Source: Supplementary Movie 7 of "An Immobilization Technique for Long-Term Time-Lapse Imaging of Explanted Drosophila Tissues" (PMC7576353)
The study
The authors hold dissected, living Drosophila tissues in low-gelling agarose under culture medium, and test whether this allows stable filming for many hours in tissues from young larvae to adults.

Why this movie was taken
Two glial types of the developing lamina, epithelial and marginal glia, are packed too densely to follow when all are labelled. Here dpp-GAL4 drives FlexAmp, which switches on permanent membrane GFP (myristoylated-GFP, shown in grey/white) in a random subset of cells. Label is expected in the glial precursor domains at the dorsal and ventral tips of the lamina, in cells originating there, and in the lobula plug. The explant is a wandering third-instar brain (animals raised at 29°C), oriented for a lateral view of the lamina. Two-photon imaging, maximum intensity projection. A title card comes first; coloured dots and lines are tracking marks added by the authors, as are arrows; a cropped zoom is included. Clock hh:mm:ss; scale bar 20 µm; frame interval not stated.

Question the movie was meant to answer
How do individual labelled glia behave over time, in position and in shape?

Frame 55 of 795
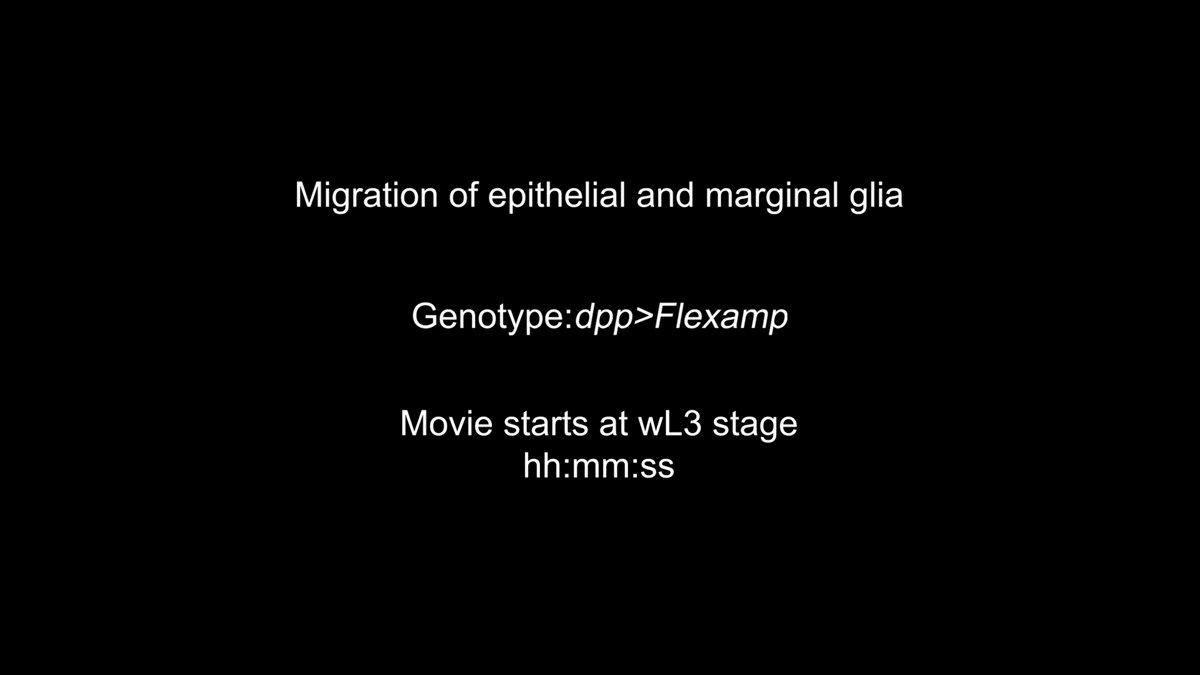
The developing lamina, the fly's first optic relay, is being built at this stage from incoming photoreceptor axons, newly born neurons and glia. In earlier work on fixed brains, R1–R6 growth cones stop between two glial layers, epithelial glia on one side and marginal glia on the other, so these glia help define where the axons halt. The glia arise elsewhere, in dpp-expressing precursor domains at the dorsal and ventral tips of the lamina, and are thought to migrate inward, probably guided in part by axons. Neighbours are so crowded that a fully labelled layer hides individual behaviour.

FlexAmp solves this by turning a cell's dpp-GAL4 activity into a permanent, heritable membrane GFP label in a random subset of cells. A glial cell should therefore stay visible after leaving its precursor domain, with its processes outlined; the label records the cell's history, not current dpp expression. The experiment can now ask whether single glia travel steadily or in bursts, in which direction, and how they reshape as they settle.

No tissue is visible yet: the title card gives only the genotype and the wandering third-instar start, when lamina assembly is normally under way. The glia's starting positions and motility remain unknown.

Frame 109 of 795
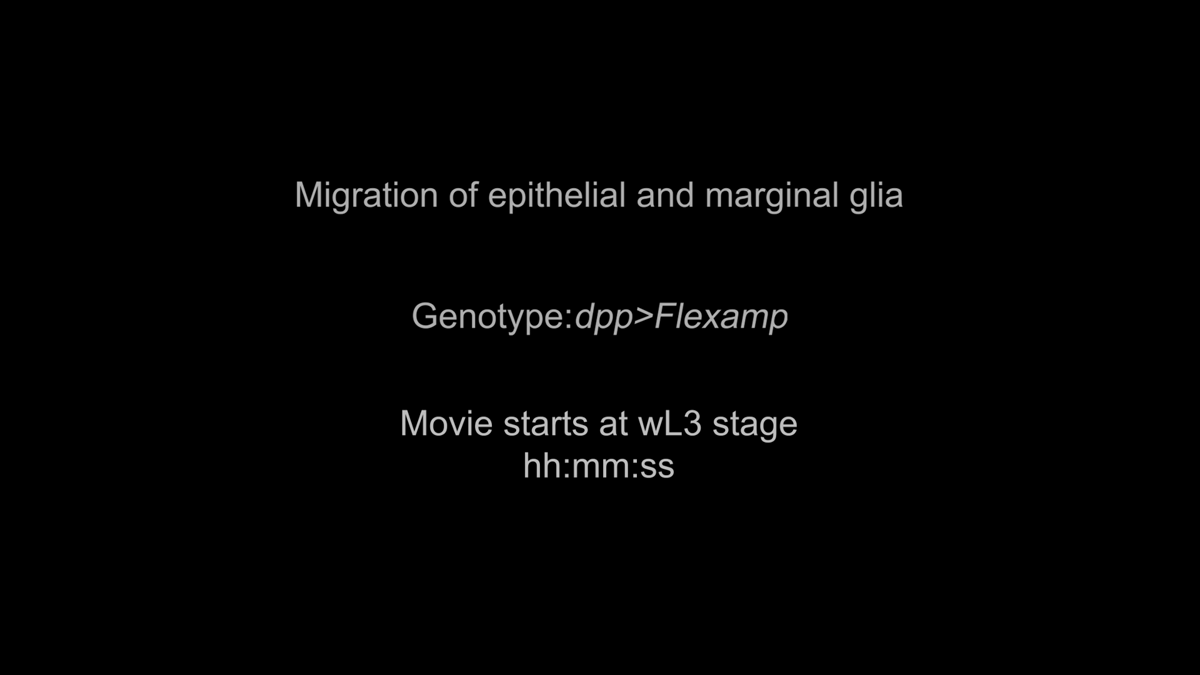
The glia have still not come into view, so this interval adds nothing about how they move or change shape: the title card is only fading, and the fading is an edit, not a change in GFP. No developmental time can be read from it either, because the tissue clock has not appeared.

When the explant does appear, the first labelled cells will need careful reading. FlexAmp marks any cell with a dpp-GAL4 history, so a labelled cell may be a precursor still in a tip domain, a glial cell already on its way or settled in the lamina, or a lobula plug cell unrelated to the question. Position and later behaviour, rather than label alone, will have to separate these. Because the stack is projected into one plane, epithelial and marginal glia at different depths may also overlap.

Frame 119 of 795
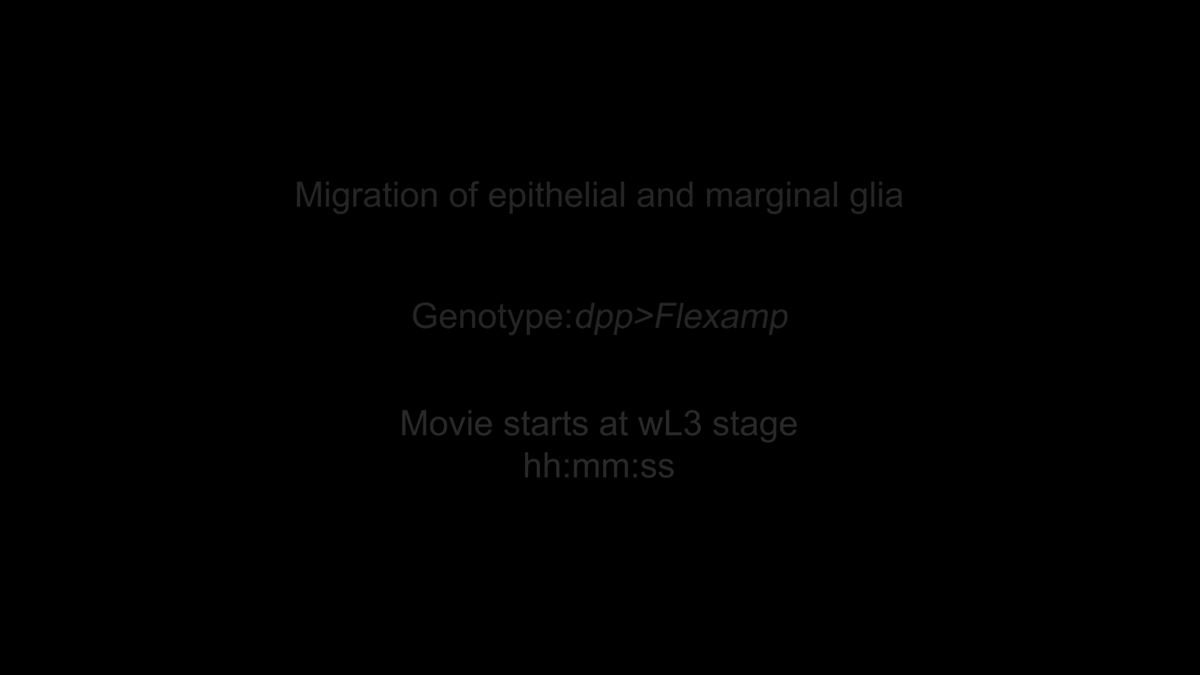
The glia remain out of view, so the system shows no change here: the title card has nearly finished fading, no labelled membrane or tissue clock has appeared, and no developmental time can be assigned to the interval.

The first tissue view will serve as the baseline. Because the label is inherited and the explant is taken at the wandering stage, after lamina assembly has normally begun, some glia have probably already left the tip domains before filming starts. A labelled cell sitting inside the lamina at the outset would therefore show where it had got to, not that it moved in the explant. Migration will need the same cell to change position relative to its labelled neighbours; if all the labelled cells shift together, drift or growth of the whole brain would be the simpler explanation.

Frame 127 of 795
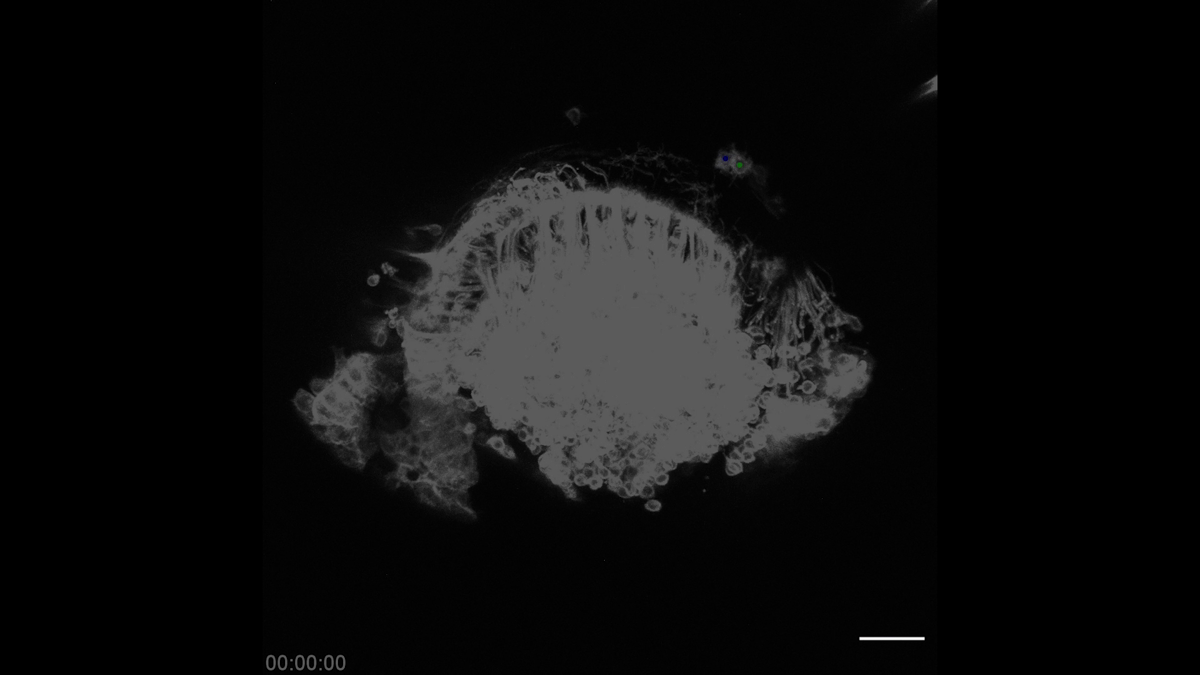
The explant now gives its baseline at 00:00:00: a few labelled cells stand apart in the probable lamina region, beside a dense dpp-lineage population. The dense mass is probably the lobula plug, since rounded cell bodies crowd one side and parallel, neurite-like fibres fan from it toward the opposite, arched edge. In other work, dpp-expressing inner proliferation centre progenitors supply plug neurons, which would explain why so many cells carry the label here. So the sparse labelling I described earlier holds for the isolated glia, not the whole field.

Labelled clusters flank the plug, and some probably include the glial precursor domains, though the label cannot confirm that. Beyond the arch, the authors mark two adjacent cells, presumably glia, in a ragged patch about 10 µm across. A faint extension from it points roughly toward the nearer flank, compatible with an origin there. With one time point, neither migration nor reshaping has been shown.

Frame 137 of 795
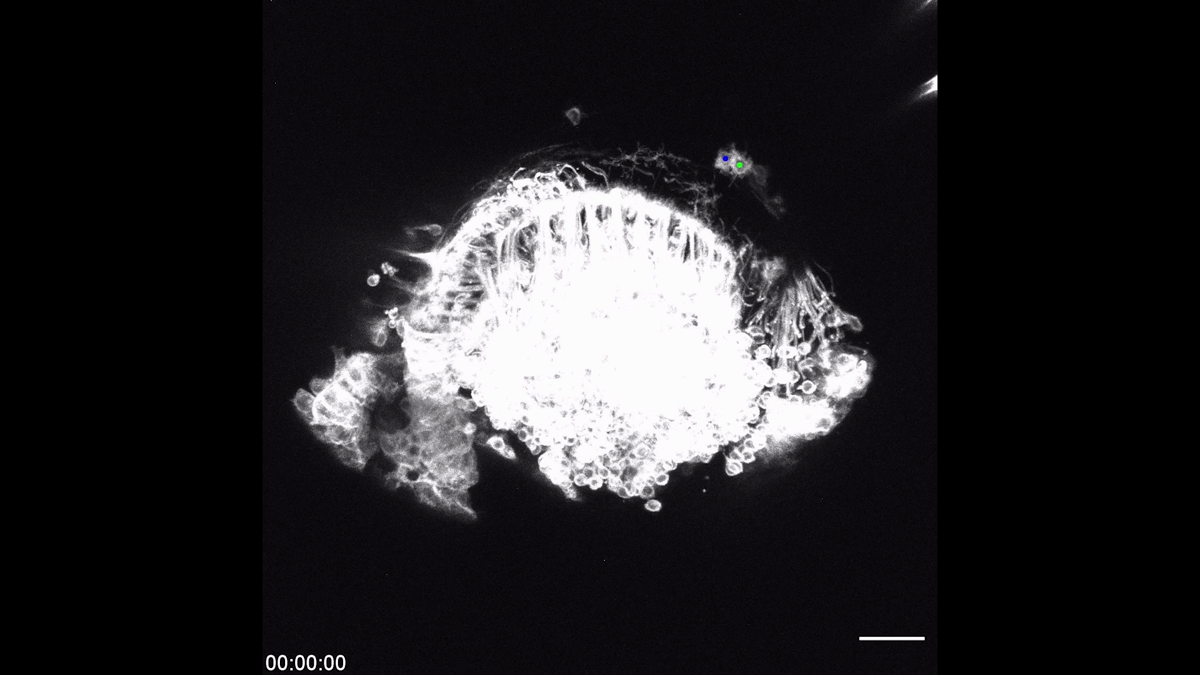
The explant has not advanced: the tissue clock still reads 00:00:00 and every cell keeps its place and outline, so the rising brightness is the movie fading in, not GFP building up.

At full brightness, the baseline is clearer. The two marked cells, presumably glia, share a ragged border with short protrusions, and their faint trailing membrane reaches about 15 µm back toward the nearer flank. That could be a process left along a migration route or simply part of another cell at a different depth. Fine, branched fibres lie between the arch and the pair; they are probably neurite endings of the dpp-lineage plug neurons, perhaps in the medulla, rather than glial processes. The plug's signal is saturated, so single-cell behaviour can be read only in the isolated cells and at its margins.

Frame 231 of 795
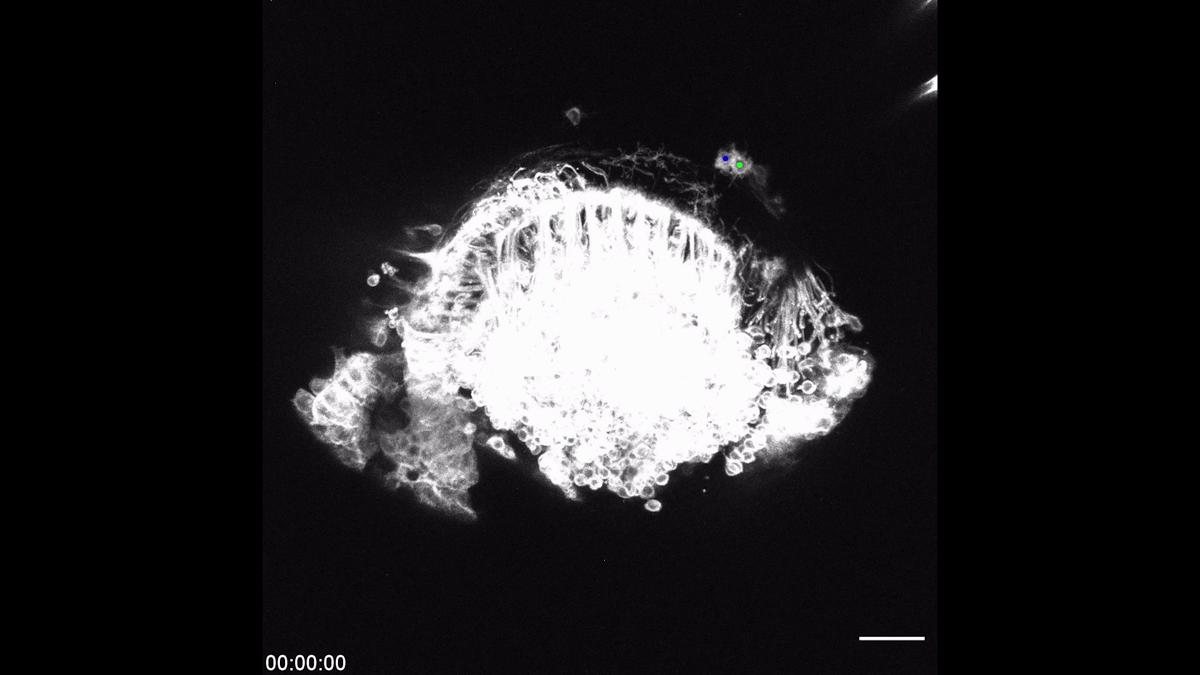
The explant is still at 00:00:00 and no cell has moved or reshaped, so the glia have not yet revealed any behaviour. What this interval adds is the authors' anatomy: they outline the dense central mass as the lobula plug, supporting my reading, and bracket both flanking clusters as glial progenitor domains. They draw epithelial and marginal glia migrating from each domain along a curved path over the plug, toward the middle of the lamina.

On that map, the two marked cells lie roughly 70 µm from the nearer domain, close to the inner end of the drawn route. If they came from there, they made most of that journey before filming. Their faint trailing membrane points back along the route, as a rear process might, though it could still belong to another cell. The arrows state an expected direction: continued migration would carry the pair further inward relative to the plug, whereas settled glia would hold position while their processes remodel.

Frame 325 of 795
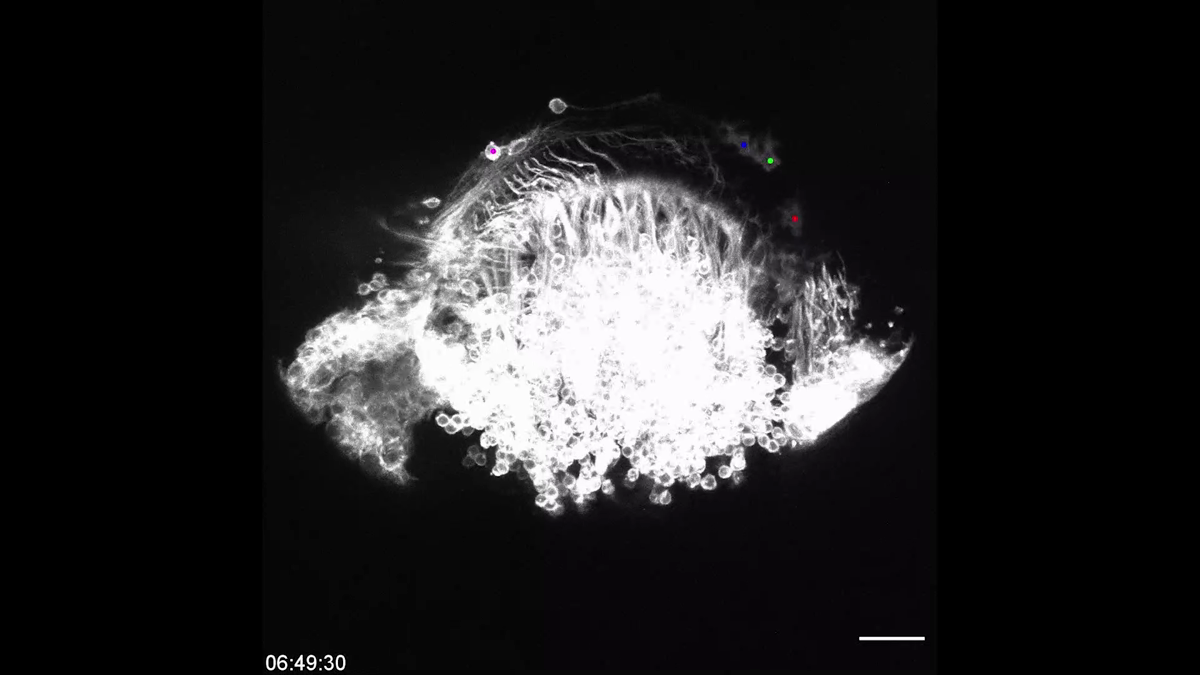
The glia now show two behaviours. A compact labelled cell beside the plug on the far flank, not visible at 03:09 and so probably arriving from another depth, is marked at 03:21. It covers about 25 µm in 70 minutes along the drawn route toward the middle of the lamina, then only about 5 µm in each of the next two intervals. The fibres beneath it shift only 1–2 µm during the burst, so it does travel over the tissue. Yet a small labelled fragment ahead of it follows the same curve, covers about 35 µm in the same 70 minutes and also slips back afterwards, so something carrying both may add to the cell's own migration. A second marked cell, from the nearer flank, creeps about 10 µm toward the middle.

The original pair makes no net inward progress. One cell advances about 9 µm outward by 04:37 and then falls back about 5 µm, while its neighbour shifts about 10 µm toward the nearer flank, leaving them twice as far apart with ragged processes. Neighbouring tissue itself shifts 4–5 µm toward that flank and 3–6 µm outward, which explains much, but not all, of this.

The far progenitor domain first opens a wider internal gap, by about 02:10, then fills it by about 04:30, perhaps through rearrangement, growth or tissue at other depths coming into view. A rounded cell above the arch extends a fine process to about 30 µm, more like a neurite than a glial extension.

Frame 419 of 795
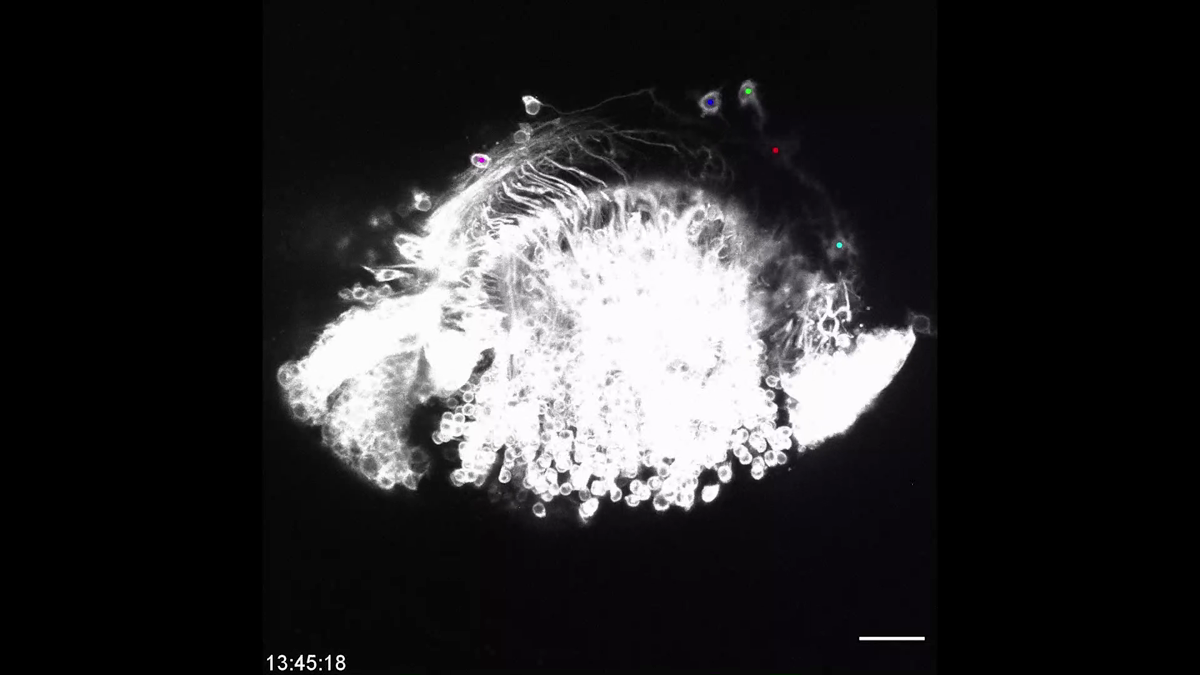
The glia of the nearer flank now travel toward the middle of the lamina after their slow start. Over seven hours, the original pair and the third cell behind them move about 17–23 µm outward and inward along the lamina. The plug's arch and the neurites beside the pair meanwhile drift no more than about 3 µm, and first in the opposite direction, toward the plug, so tissue movement cannot produce this advance. Timing also differs between cells: the third creeps only about 1–2 µm for two hours while one of the pair advances roughly 9 µm, then covers about 8 µm in 75 minutes. That favours active, intermittent migration.

The pair's outlines resolve into compact bodies with short processes, and one trails a process toward the third cell. A fourth cell, marked from about 11:58, lies farther back; faint membrane links parts of the file, perhaps a shared route or cell contact.

The far-flank cell now stalls, its roughly 5 µm retreat no larger than its neighbour's drift. Beside that domain, a spindle-shaped cell briefly shows a 20 µm pointed process, then shortens it.

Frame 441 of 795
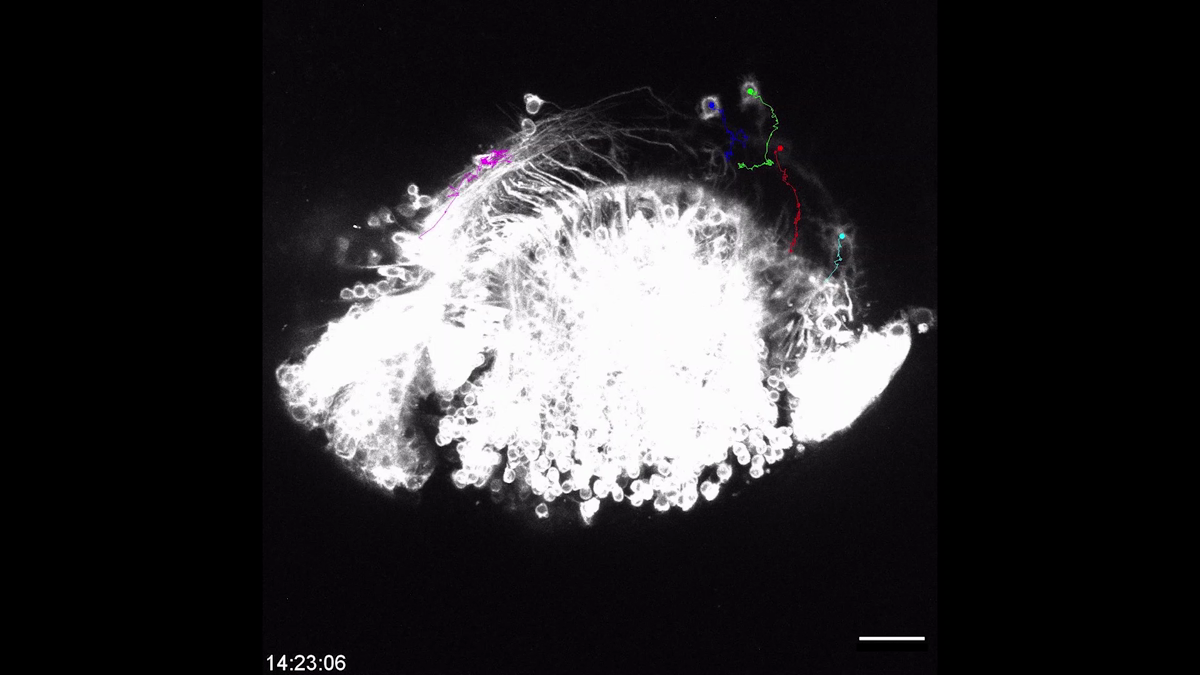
The glia have nearly finished the filmed journey: over about 44 minutes none advances more than roughly 3 µm, with the rearmost nearer-flank cell gaining most. The live sequence runs to 14:29; the clock's return to 14:23 is an edit holding a still while the authors overlay each cell's track.

Those tracks support cell-by-cell migration better than shared drift, because the paths differ. The far-flank cell runs almost straight and then knots on itself, making a net advance of about 30 µm before stalling. The third cell follows a fairly direct path of similar net length. One original-pair cell goes sideways about 9 µm toward its own flank, then turns outward and inward along the lamina; its partner wanders before leaving. Such searching could reflect changing guidance or adhesion, though axons are unlabelled. Tissue stretching still contributes an unknown share.

Beside the far progenitor domain, rounded cells spread into a clear file of about five. They may be dispersing, but their identity is uncertain.

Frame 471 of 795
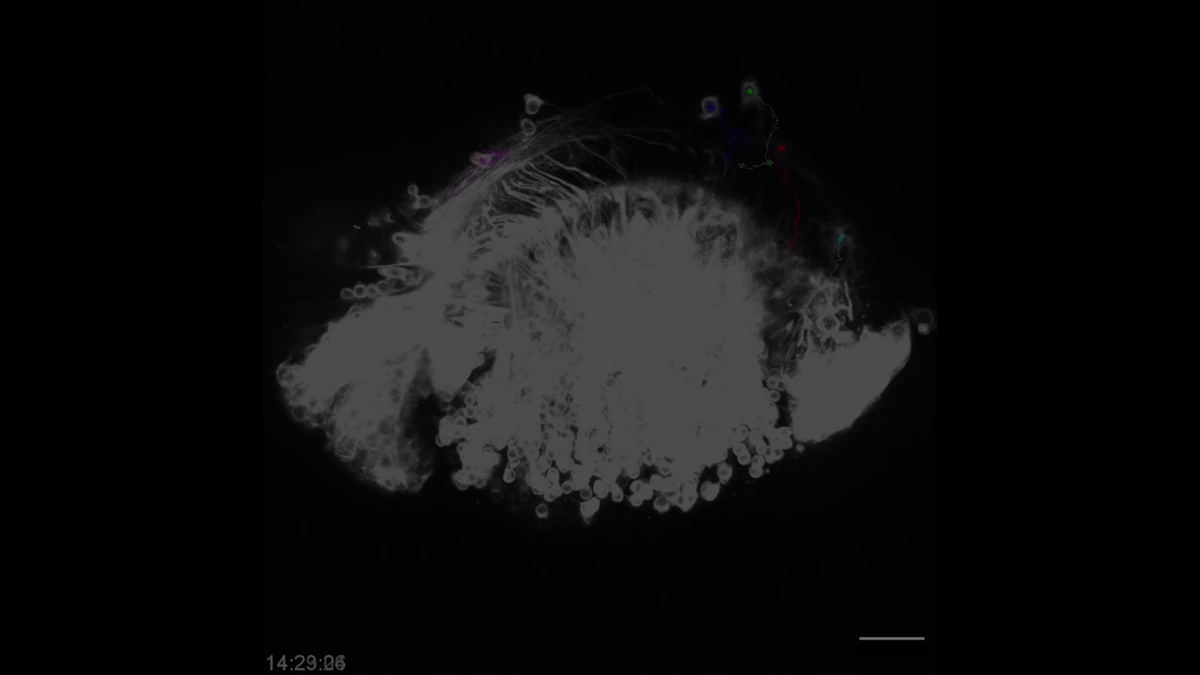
The glia do nothing new here: the explant is held as a still with its tracks and then fades out, so the dimming is an edit, not bleaching or loss of GFP. The clock digits from 14:23 and 14:29 overlap during the fade, and the labelled bodies show no clear double outlines, so any movement over those six minutes is too small to resolve.

The finished tracks do allow a comparison of net travel. The far-flank cell and the third cell each end about 30 µm from where they were first marked, the original pair about 17–23 µm and the rearmost cell about 14 µm. Averaged over many hours, that is only a few micrometres per hour, well below the far-flank cell's early burst of about 25 µm in 70 minutes. Pausing, rather than uniformly slow crawling, therefore probably accounts for much of its low average. The third cell's membrane is faint at its endpoint, making its final shape the least certain.

